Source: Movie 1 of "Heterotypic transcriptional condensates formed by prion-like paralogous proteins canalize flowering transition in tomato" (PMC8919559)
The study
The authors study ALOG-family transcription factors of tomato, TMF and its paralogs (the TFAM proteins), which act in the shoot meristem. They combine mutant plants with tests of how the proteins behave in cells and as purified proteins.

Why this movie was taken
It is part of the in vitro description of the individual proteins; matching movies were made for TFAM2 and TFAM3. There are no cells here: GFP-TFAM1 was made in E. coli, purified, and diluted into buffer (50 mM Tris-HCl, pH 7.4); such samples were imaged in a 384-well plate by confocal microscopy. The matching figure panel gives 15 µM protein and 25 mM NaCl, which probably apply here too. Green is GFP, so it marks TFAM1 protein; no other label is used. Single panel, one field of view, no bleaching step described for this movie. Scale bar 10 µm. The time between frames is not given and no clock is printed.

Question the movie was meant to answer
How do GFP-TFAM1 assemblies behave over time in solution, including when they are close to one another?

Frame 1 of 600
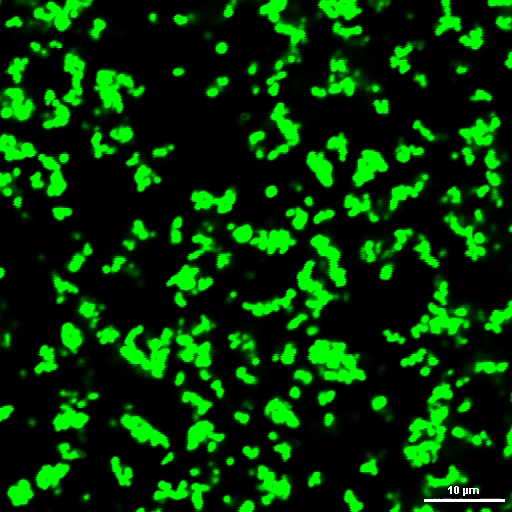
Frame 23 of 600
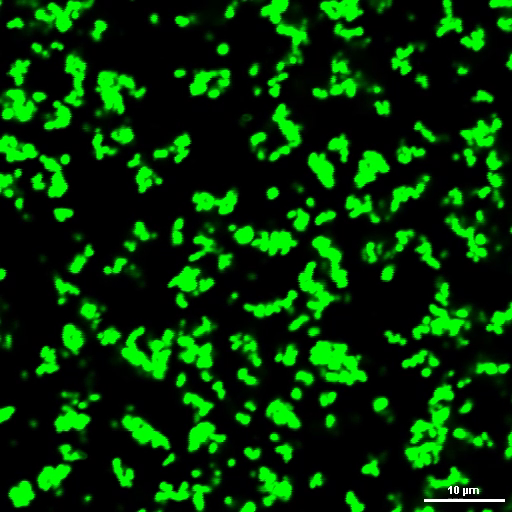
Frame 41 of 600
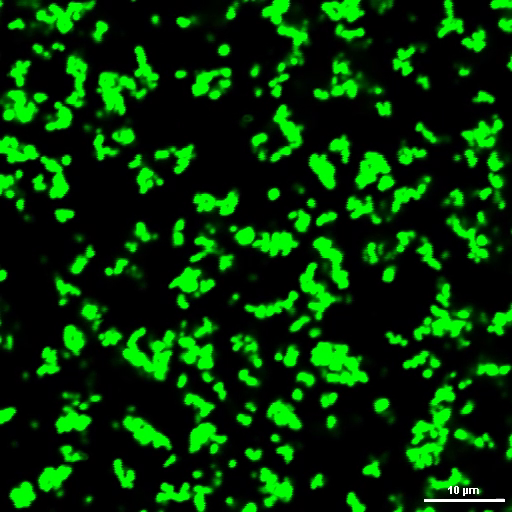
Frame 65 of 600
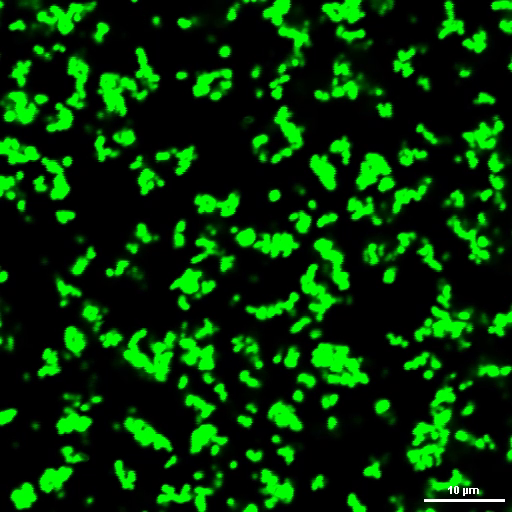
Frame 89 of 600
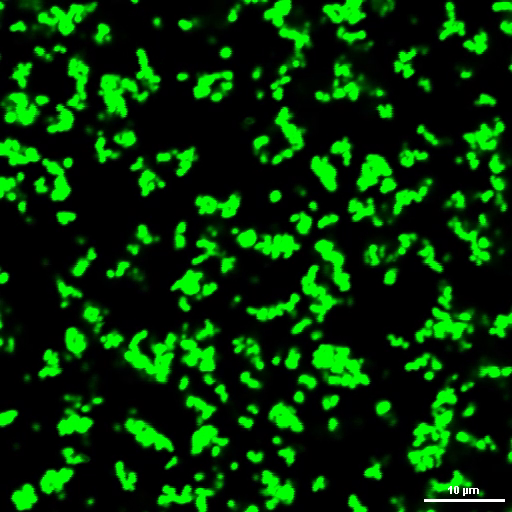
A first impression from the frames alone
Clusters are packs of similar units about 1 µm across or wide, as if TFAM1 bodies form, harden at one size and only then aggregate. Seen: at frame 1 many clusters look like solid lumps because of clipping. By about frames 376–599 the same lumps resolve into small, similarly sized lobes with narrow clefts, and free pieces that dock are single or multiple units of that size. Established: liquid droplets that stay liquid coarsen to a broad range of larger round bodies, whereas arrested droplets aggregate like colloids. Inference: TFAM1 may pass through a short liquid stage that stops near 1 µm. Fading of the signal probably only reveals the units, although slow hardening or shrinkage that deepens the clefts is not excluded.

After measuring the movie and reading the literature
TFAM1 clumps stay lumpy rather than rounding up
In one movie, irregular clumps of the purified plant protein TFAM1 keep their lumpy outlines instead of rounding up; the lumps, often about a micrometre wide, become visible mostly because an over-bright image fades, and neither a fixed lump size nor a liquid origin is shown.

Does purified TFAM1 merge like a liquid, or only stick? The first reader saw solid-looking clusters resolve into lobes about 1 µm wide and proposed that TFAM1 bodies harden at one size before they aggregate. How the bodies form was not filmed, so a liquid origin is untested here, and no unsaturated data exist.

The lobes are real and static. Most of their late appearance is optical: saturated pixels fall from 9.9% to 1.9% as the signal fades to about 0.67. In 166 lobe pairs, fading plus clipping predicts a mean early cleft ratio of 0.751; 0.756 was observed. Three results go the other way: 40 unsaturated peaks fade only to 0.78, which would leave 0.056 unexplained; some pairs deviate by up to 0.26; and the model predicts too many early maxima. A small deepening remains possible.

One size is not supported. The 185 unsaturated lobes have a CV of 0.27, but random texture gives the same. Compact bodies (34 of 174 objects) span 0.54-2.22 µm (5th-95th percentile), and Movie 4 holds larger ones. TFAM1 is nonetheless narrower in thickness than TFAM3.

What holds best is the lack of rounding, in this movie. Fifty-five non-convex clusters, out of 123 matched objects, keep mean solidity (0.751 to 0.752) and eccentricity (0.841 to 0.835). The matching leaves out objects that merged. One followed piece docks near frame 150 and stays lobed. In TFAM3, 5 of 5 elongated droplets become less eccentric (0.736 to 0.521), although their solidity does not show it.

The contrast with TFAM3 is one of degree. Some TFAM3 bodies keep a waist throughout, the TFAM3 pair in Fig. 4I is also still distinct at 18 s, and FRAP recovery is as low as that of TFAM1. TFAM2 clusters look lumpy by eye but were not measured.

The source paper already reports irregular TFAM1 and TFAM2 assemblies but says that all three proteins fuse by necking and relaxation. Figs S3C and S5 show these assemblies and were not opened, so absence from the paper is not established. The nearest opened work is arrested coalescence of FUS LC, with simulations of the same mechanism. New here is only a TFAM1 case that does not match its authors' description. Arrested coalescence is the leading cause, at about even odds; amorphous precipitation is the main rival.

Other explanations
1. One-size bodies harden near 1 µm, then aggregate. For: CV 0.27 in 185 unsaturated lobes; thickness narrower than TFAM3. Against: that subset excludes bright lobes and random texture matches it; compact bodies have CV 0.52; larger bodies in Movie 4. About 0.1. 
2. Amorphous precipitation or network growth without a liquid stage, lobes being rough texture. For: random-texture null; no view of formation. Against: round bodies, a ring and a vacuolated body in Movie 4. Centrifuging before dilution does not exclude later precipitation. About 0.35. 
3. Clefts deepen by hardening or shrinkage. For: maxima count; 0.056 unexplained at k=0.78; outlying pairs. Against: mean match at k=0.669; unsaturated clefts fade less than edges in 3 of 4 bins; gain-matched area within about 2%. About 0.2 for a small contribution. 
4. Scan noise. For: line combing in frame 1. Against: clefts persist in 24-frame averages. Below 0.05. 
5. Authors' fusion by necking and relaxation. Against, in this movie: 55 clusters without mean rounding and 1 docking piece still lobed; merging objects were left out by the area match, so rare fusion is not excluded. About 0.1.

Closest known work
Nearest opened: PMC8811844 (passages), FUS LC kinetically trapped condensates with arrested coalescence and slowed mobility in vitro. Same kind of behaviour; differs in protein, cold trigger and larger size (about 9-44 µm). Left as new: only that TFAM1 clusters, called fusing by their authors, do not round up in this movie. 
PMC8919559 (opened, source): reports the irregular form; claims fusion. 
PMC8924231 (passages): simulations in which bonds strengthening faster than fusion give aspherical arrested condensates. 
PMC11782662 (passages): Bik1 fractal network at about 30-300 nm, a different scale. 
PMC7360371, PMC11788481 (search abstracts only): models of long-lived multi-droplet states.

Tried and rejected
Row-parity test for combing gave zero in every frame, combed ones included: no power. Never-saturated lobe pairs: 2 only. Lobe size as evidence of units: random texture gives the same values. IoU of the docked piece mixes display change with shape. Solidity does not detect TFAM3 rounding (0.958 to 0.950), partly because 1 of the 5 droplets gained a neighbour or neck; eccentricity does. Sharpness in dim objects is nearly constant (0.213 to 0.204), so better focus does not explain the clefts.

